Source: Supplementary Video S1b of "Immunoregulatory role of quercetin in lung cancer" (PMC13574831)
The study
The authors test what quercetin, a plant flavonoid, does in lung cancer models, including human lung tumour cell lines, mice and cultured lung slices. One part uses a scratch (wound healing) assay in two human cell lines, A549 (lung adenocarcinoma) and H520 (squamous cell carcinoma), with and without 50 µM quercetin.

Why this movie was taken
It is one of three replicate movies of the A549 control group, without quercetin (the paper's stated control is DMSO, the solvent), for comparison with treated cells. Cells were grown in a 24-well plate for 24 h, exposed to mitomycin C for one hour, scratched once with a 100 µl pipette tip, washed and filmed. Phase contrast, no fluorescent marker; a single panel, with the cell-free scratch running vertically between two cell sheets. One image every 20 min for 20 h (61 frames). No clock or scale bar is visible in the first and last frames.

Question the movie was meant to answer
How do the A549 cells bordering the scratch behave over 20 h without quercetin, and does the width of the gap change?

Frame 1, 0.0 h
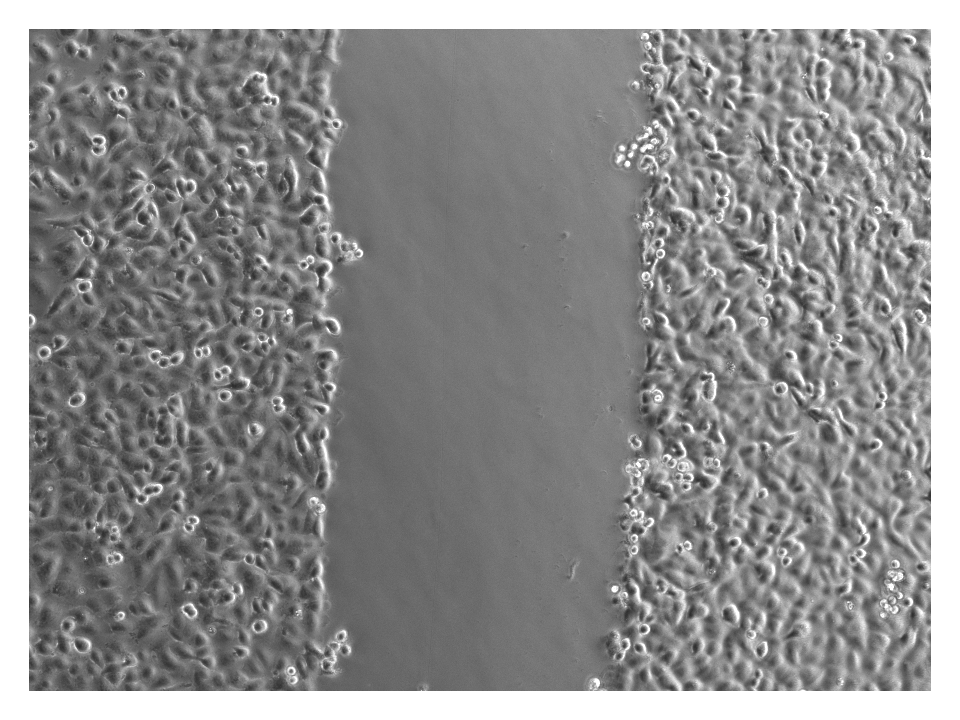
A549 cells are lung adenocarcinoma cells that grow as an attached epithelial sheet, joined to neighbours by fairly loose cadherin-based junctions and to the plastic by integrin adhesions. Tearing away a strip gives the cells at the border a free side. In wounded epithelia generally, loss of contact, together with signals from damaged cells and growth factors, activates Rac and Arp2/3-driven actin assembly, so that border cells extend lamellipodia, grip the substrate and pull forward while followers move up behind. Mitomycin C crosslinks DNA and should limit proliferation, so any narrowing here should mostly reflect spreading and migration. This untreated group sets the baseline against which quercetin is judged.

At this moment the sheets are dense and nearly confluent on both sides, and the gap holds no attached cells. The border cells have barely responded: many are thick and bright-rimmed, some lie along the cut, and only a few faint, thin protrusions reach onto bare substrate, so the edges are still close to straight. Refractile round cells are scattered over the sheets, singly, in pairs and in clumps at the wound margin. The marginal clumps are probably cells dislodged by the tip; elsewhere, mitotic, dying or loosely attached cells cannot be told apart in one frame.

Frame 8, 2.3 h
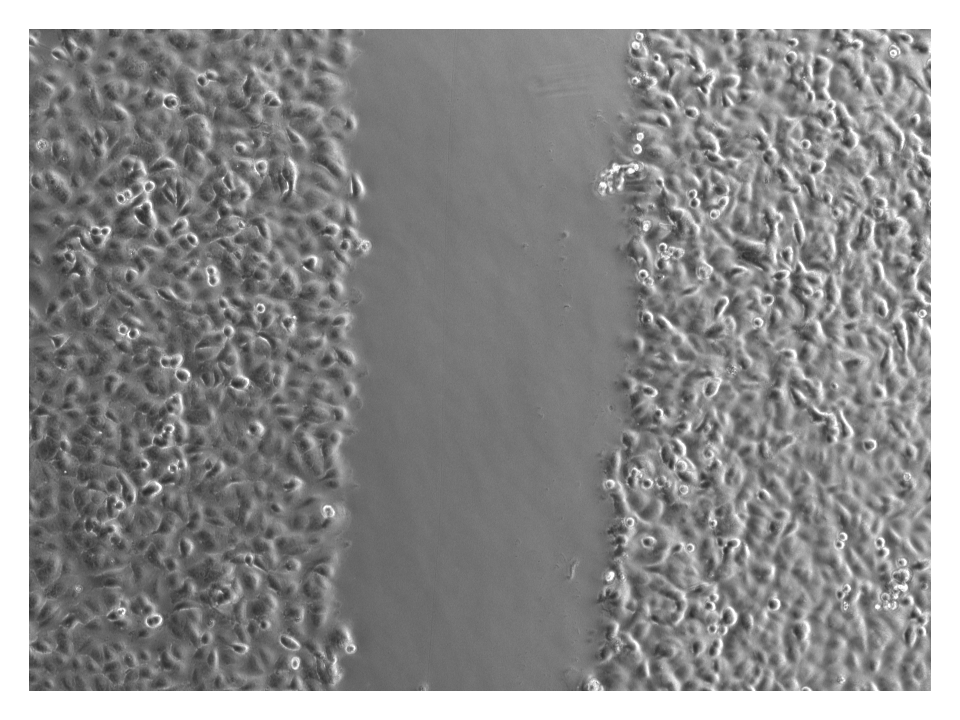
The border cells have switched from recoiled to migratory, and both sheets are now advancing onto the bare plastic. The thick, bright rim along the cut has broken up as border cells flatten; many now point into the gap, with faint, thin skirts ahead of them that are probably lamellipodia. The gap has narrowed by roughly a tenth, but the two sides start differently. The sheet with the large marginal clumps (the clump side) hardly moves for the first hour, then advances quickly, while the opposite sheet moves from the start; by now each has gained a similar distance. The lag fits the time needed to rebuild actin and integrin adhesions, perhaps lengthened where the tip left more damaged cells. The sheets advance as cohesive fronts, with no single cells breaking away, so junctions are apparently holding. Spreading and crawling cannot yet be separated.

Some of the round cells can now be interpreted: in the opposite sheet, round cells pinch into tight pairs within 20 to 40 min, and several pairs then flatten back into the sheet. These are completed divisions, so mitomycin C has not stopped mitosis; cells already past DNA replication may still divide. Some dislodged cells at the margin have disappeared, probably by detaching or respreading.

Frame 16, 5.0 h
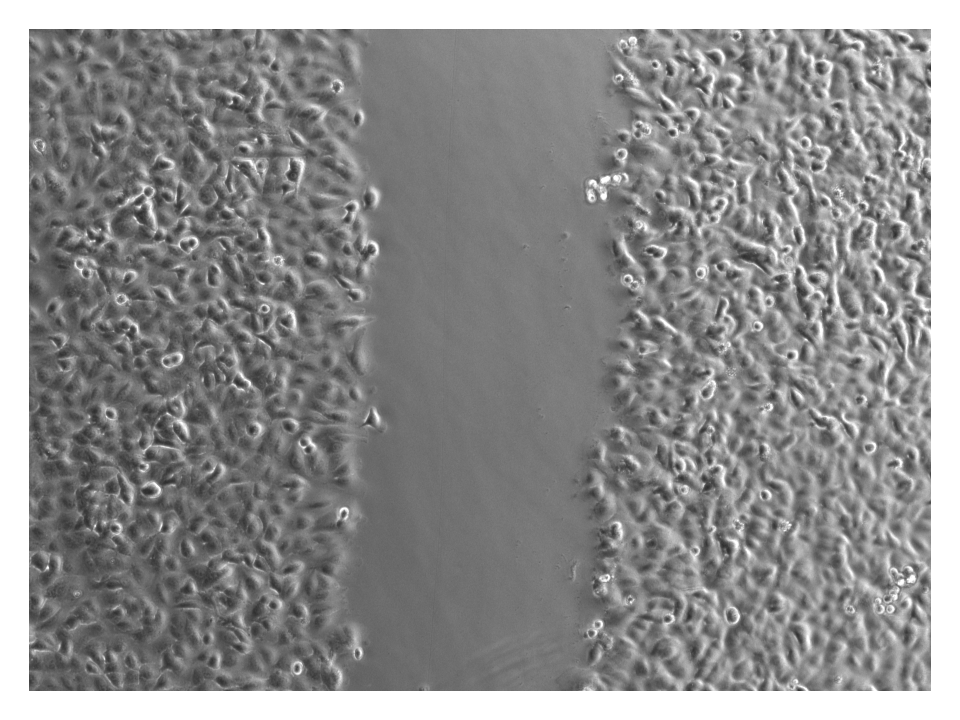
Both sheets keep advancing by collective migration. The gap narrows by roughly another tenth at a fairly steady pace, and the two fronts now gain nearly equal ground. Continued travel after the initial flattening points to crawling as well as spreading.

The fronts are becoming uneven: opposite the clumps, a few border cells taper into the gap, one now sharply triangular, and some cells behind them are stretched toward it. These resemble the leader cells of other epithelia, where Rac-driven protrusion at the front and actomyosin pulling through cadherin junctions draw followers along. Here, that role is a guess, but no cell has broken free, so cohesion holds. The clump of bright cells beside the clump-side margin shifts with it, so it is probably carried by the border cells.

Division still reaches the migrating zone: just behind the front opposite the clumps, two cells round up, split into pairs by 4.3 h, and the daughters elongate back into the sheet by 5.0 h. Proliferation therefore adds some cells near the edge, though most of the steady advance probably comes from migration. Behind the clump-side front, by contrast, one rounded cell breaks into small granules by about 4.3 h, and other granular, fragmented bodies lie over that sheet, so some cells are probably dying.

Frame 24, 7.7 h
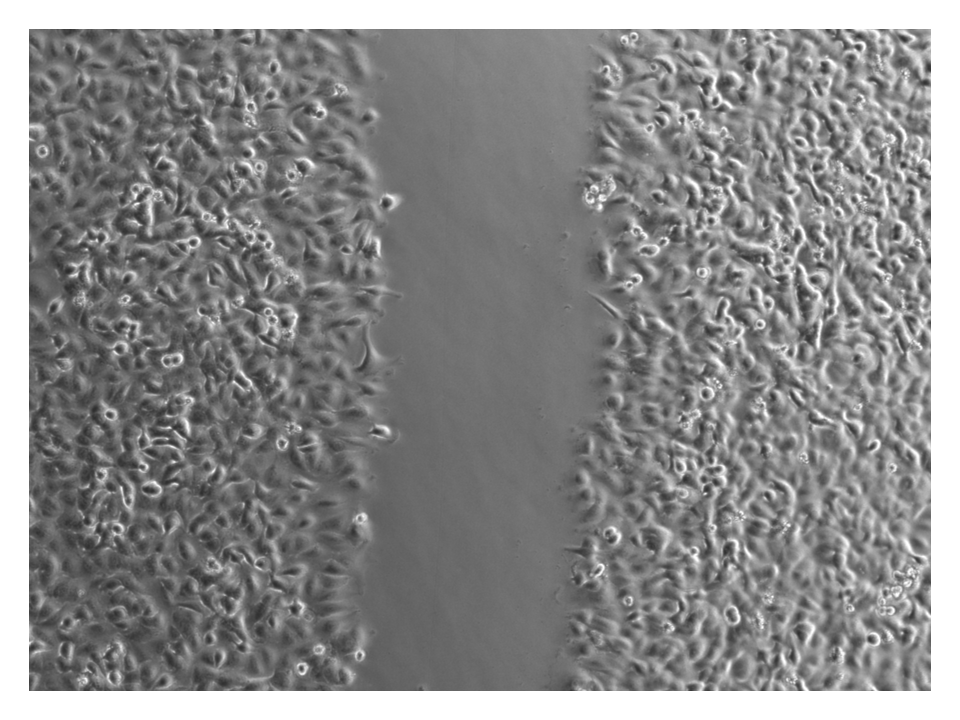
Collective migration continues with little slowing: the gap loses slightly under another tenth of its original width, with both sheets contributing. Border cells are becoming more polarized. The triangular cell now has a compact body behind a thin fan, probably a Rac-driven lamellipodium, and another cell farther along that front looks similar. Slender cells also point into the gap from both sheets. Most stay close to the front, and the space behind the protruding cells fills in, so cohesion largely holds, although their pull on followers remains unproven.

The fate of rounding cells is changing. In the sheet opposite the clumps, a string of cells several cell widths behind the front rounds up and becomes knobbly or granular between about 5.3 and 7.7 h, and no clear division is seen there. Death is likely, perhaps because cells damaged by mitomycin C now fail instead of dividing; scratch injury is less likely so far from the cut. The clump at the clump-side margin compacts and turns granular while the front draws level with it, weakening my idea that border cells carry it. Fragmented bodies now dot both sheets. At least one round pair persists for over two hours, too long for ordinary mitosis, so not every pair marks division.

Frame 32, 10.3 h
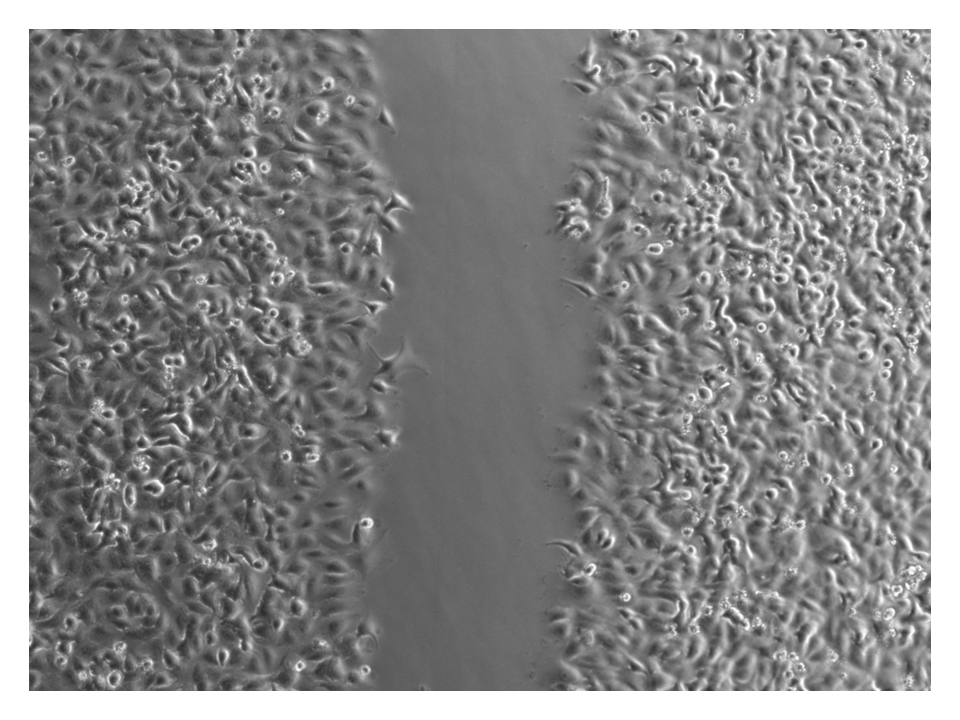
Both sheets are still migrating collectively, and the gap loses slightly under another tenth of its original width, with the clump side now gaining somewhat more ground. The fronts are rougher because border cells now protrude to different extents. On the opposite, slower margin, a curved, stretched cell becomes branched and holds a broad, thin fan over bare plastic. Its arms still reach back toward the sheet across a small open pocket, so it probably stays tethered while Rac-driven protrusion pulls ahead of its neighbours. The earlier compact, fan-bearing cells there have become more tapered or angular, as expected if lamellipodia are repeatedly rebuilt.

The clump at the faster margin opens into separate groups. In one, round bodies elongate and send spiky protrusions toward the gap, so some of these cells were probably alive and re-formed integrin adhesions; other bodies stay granular and do not spread. Granular fragments also multiply deeper in both sheets, which strengthens the case for ongoing death, although the fronts keep advancing.

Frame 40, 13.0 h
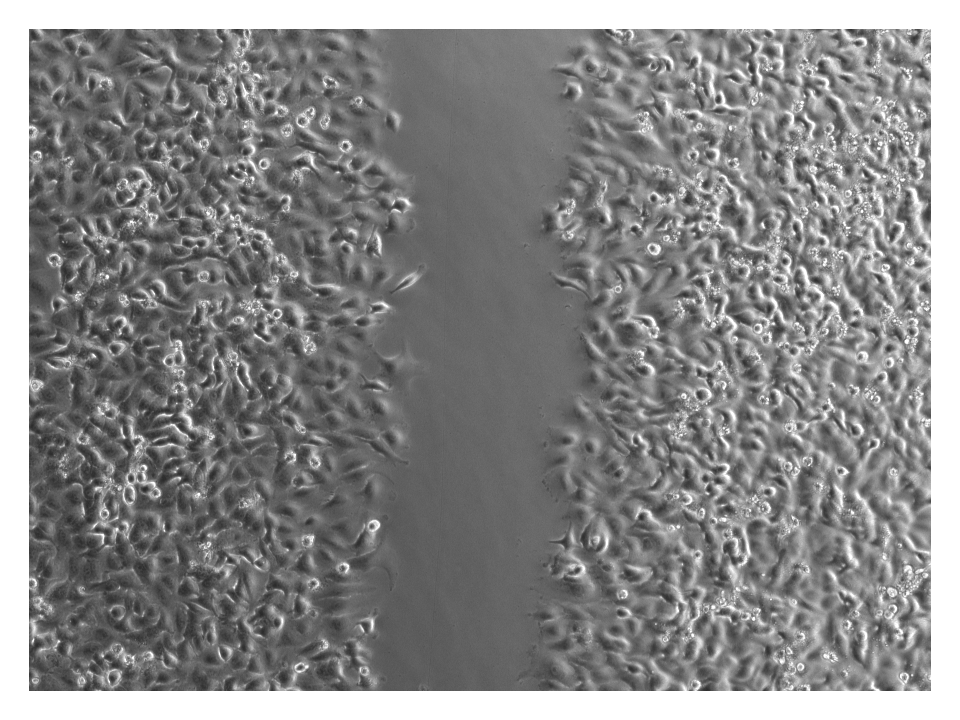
Both sheets keep migrating collectively, but a little more slowly: the gap loses about 7% of its original width. The clump-side sheet gains roughly one and a half to two times as much ground as the opposite one. On the slower margin, a slender border cell beside the branched cell shortens, loses visible contact with its neighbour at about 12.3 h, then stretches into a spindle angled into the gap with its tail ending on nearly bare plastic. It has probably just broken free, though a thin hidden link cannot be excluded. The triangular cell farther along behaves differently: it flattens but stays at the tip of a small bulge with elongated cells beside and behind it, as expected of a leader. The branched cell flattens and loses contrast while its fan barely advances, so a large lamellipodium does not by itself ensure travel. Its adhesions, or resistance from followers, may be limiting.

Granular, bead-like fragments multiply deep in both sheets, most densely on the clump side, and stay sparser among the flatter border cells. This fits apoptosis, plausibly from mitomycin C damage acting through p53, which is wild-type in A549 (PMC9800408); crowding could contribute. Without a death marker that remains inference. Migration at the fronts continues despite it, so death is not yet stopping closure.

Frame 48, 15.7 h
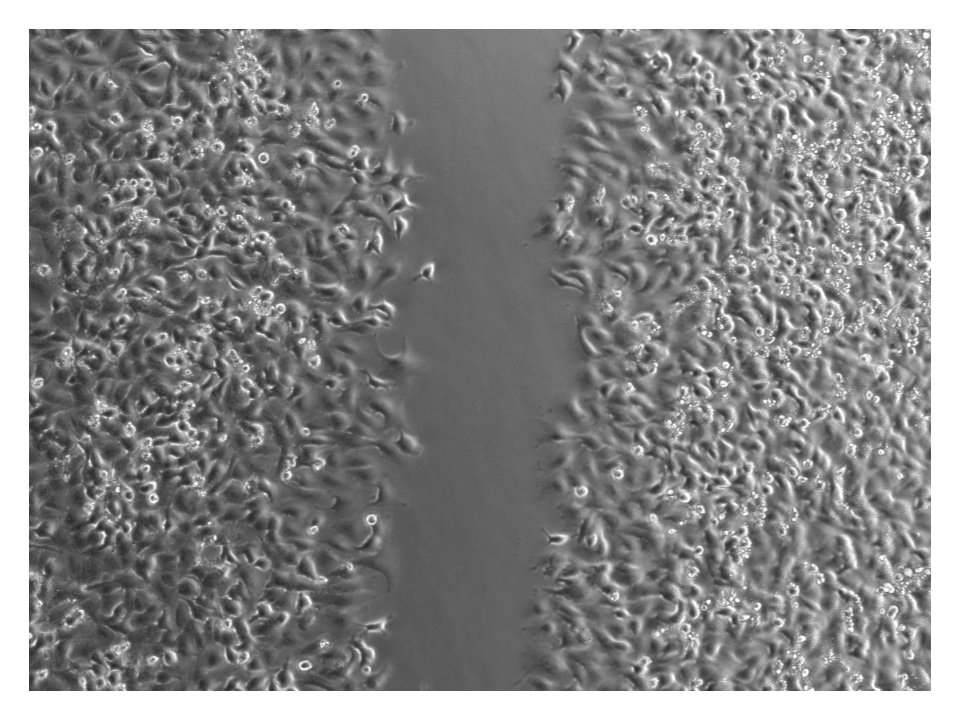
Both fronts keep crawling, but slowly: the gap loses only about a twentieth of its original width, and the clump side has lost its lead, so the two sheets now gain about equally. The spindle cell is now plainly separate, the first clear loss of cohesion. It lengthens, shortens, reaches out again and ends as a compact triangle with bare plastic behind it. That cycle fits protrusion and new adhesion at the front, followed by actomyosin contraction and release of the tail. Its followers did not come with it, so it was not an effective leader. The earlier triangular cell, still joined to its neighbours, remains the most advanced point of its stretch of margin. The branched cell's fan still barely advances.

On the clump side, a round cell a few cell widths behind the front turns lumpy, then breaks into granular bodies within about an hour. This sequence strongly supports apoptosis and shows that death also reaches the migrating zone. One nearby cell stays round throughout, so it is probably arrested or poorly attached rather than dividing normally.

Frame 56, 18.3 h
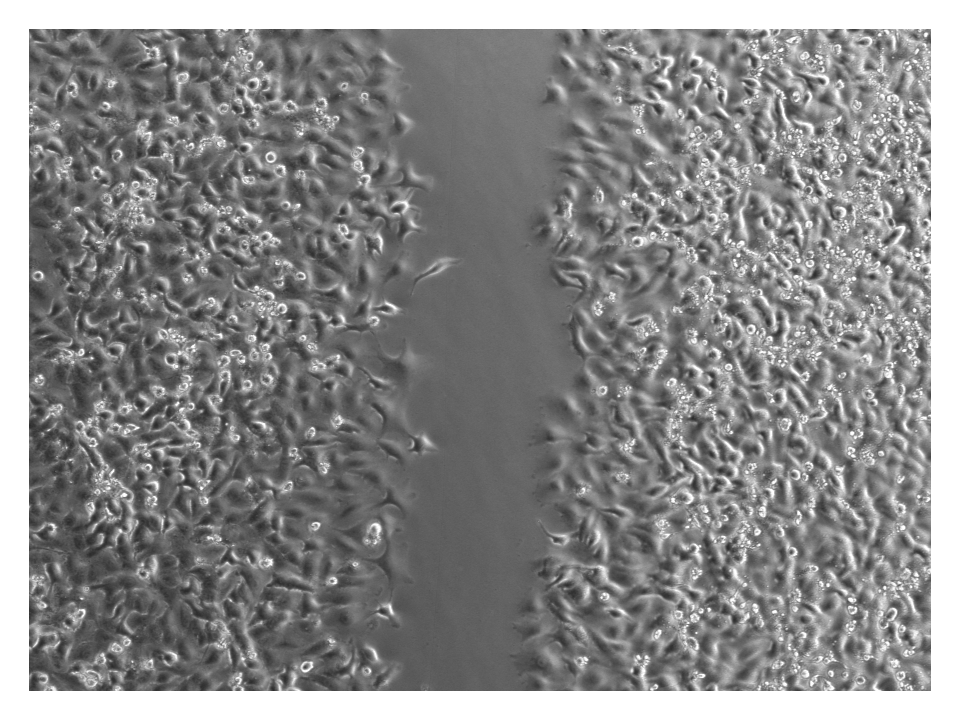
Migration is weak but has not stopped: the gap loses about 5% of its original width, with both sheets still contributing. The detached cell stretches, shortens and stretches again, ending long and forked toward open plastic, yet its body gains little ground. It remains motile, but repeated protrusion and retraction probably waste much of its effort when new adhesions do not hold.

Farther along that margin, the earlier triangular cell leans further out and a rounded pocket widens behind it, bridged by thin arms to its neighbours. Another border cell curls, compacts and moves ahead on a thin tether, while several neighbours become star-shaped. Tension is probably stretching contacts there.

Near this edge, a cell that has stayed round for hours gains a round partner at about 16.0 h. It keeps its size while the elongated cell touching it rounds up, so this is a neighbour rounding, not a division. The partner then becomes notched and breaks into granular bodies pressed against the first cell by about 18.3 h, as expected of apoptosis.

A clump deep in this sheet also breaks further into granules, and granules multiply in both sheets. Probable apoptosis is therefore widespread, and accumulating damage may contribute to the slowdown.

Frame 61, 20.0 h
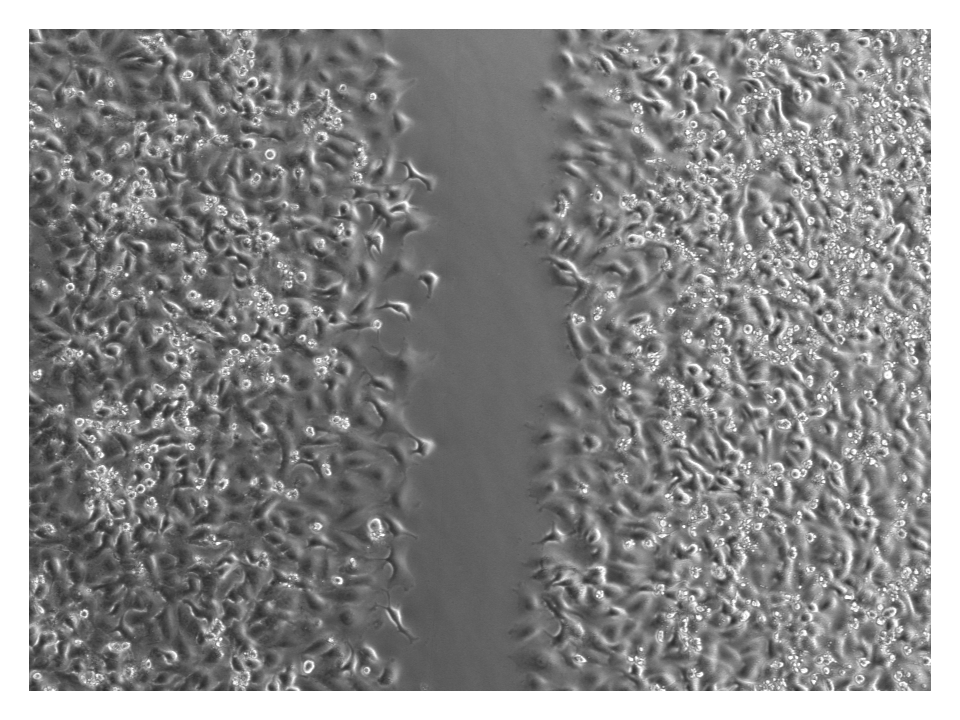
Both sheets are still closing the gap, only slowly: it loses about another 3% of its original width in the last 1.7 h, roughly half the early pace or a little less. The detached cell retracts its long front, stays compact, then curls up without gaining ground, so its protrusions probably form too few lasting adhesions. Farther along that margin, the tethered cell stretches and edges forward, and a star-shaped neighbour lengthens into the gap. The motility machinery therefore still works, but its effort is poorly coordinated.

Behind this front, three small round bodies enlarge into lobed, granular clumps over about an hour. Apoptotic blebbing is likely, which brings probable death closer to this edge too. The granules beside the long-lived round cell persist, while that cell itself stays round and has not divided.

Over 20 h, these control cells close slightly over half the gap by mainly collective migration, fastest in the first ten hours, and leave about 45% of it open. Mitomycin C damage may contribute to the slowdown, but this movie cannot separate that from weakening migratory signals or medium depletion. Treated cells should therefore be compared for survival as well as closure.

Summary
A549 cells form an attached epithelial sheet, and scratching gives the border cells a free side. In wounded epithelia generally, this triggers Rac- and Arp2/3-driven lamellipodia, new integrin adhesions and actomyosin pulling, while cadherin junctions keep the cells together. Here, the border cells began thick and recoiled, flattened by 2.3 h, and then both sheets advanced as cohesive fronts. The sheet with the large marginal clumps lagged for about an hour, caught up, and led only between about 8 and 13 h; otherwise the two gained similar ground. The gap lost about 3.5% of its original width per hour until about 10 h.

The fronts became rougher from 5 h as some cells polarized. Advance slowed from about 10 h, to roughly half the early pace after 13 h, but did not stop. One cell broke away from the margin opposite the clumps at about 12 to 13 h, while a triangular cell stayed joined at the tip of a bulge, as a leader would. Several cells completed division in the first 5 h despite mitomycin C, some just behind the front; in the regions followed later, rounded cells broke up or stayed round instead. Granular fragments, probably apoptotic, multiplied in both sheets, most densely deep on the clump side. Migration was probably the main, but not the only, source of closure.

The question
Without quercetin, the border cells flatten, extend protrusions and migrate mostly as connected sheets, and the gap narrows to about 45% of its original width without closing. The movie answers this clearly: the 0.0, 5.0 and 10.3 h frames show the fast phase, and 15.7 and 20.0 h show slower advance, looser margins and an open gap. Without a scale bar, absolute speeds cannot be given. The movie answers only partly why the cells move or slow, because spreading, crawling and early division are not fully separable. The two other control replicates also stay open, keeping roughly half and two thirds of their width, so control closure varies. As one control replicate, this movie says nothing about quercetin's effect.

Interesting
Divisions near the front are seen up to about 5 h, then rounded cells increasingly turn granular while closure slows. Mitomycin C damage acting through p53, wild-type in A549 (PMC9800408), could explain a switch from division to death, but medium depletion could contribute. I am fairly confident of death, but not of its cause. Caspase-3/7 dye, with and without mitomycin C, p53 knockdown or fresh medium, would test this.

Some bright marginal cells, apparently dislodged or dying, seem to spread again and join the front by 10.3 h, while others in the same clump stay granular. Rounded cells may therefore stay viable and add to closure. I am moderately sure, because clumped cells are hard to follow. Sparse nuclear labelling with a viability dye would settle it.

A cell detached at about 12 to 13 h and kept protruding and retracting with little net gain, while the triangular cell that stayed joined remained at the front of its bulge. Keeping contact with followers may help a border cell advance, or the lone cell's adhesions may simply fail. The detachment is clear; the mechanism is a guess from few cells. Live E-cadherin and paxillin reporters, plus a fibronectin-coated surface, would separate the two.

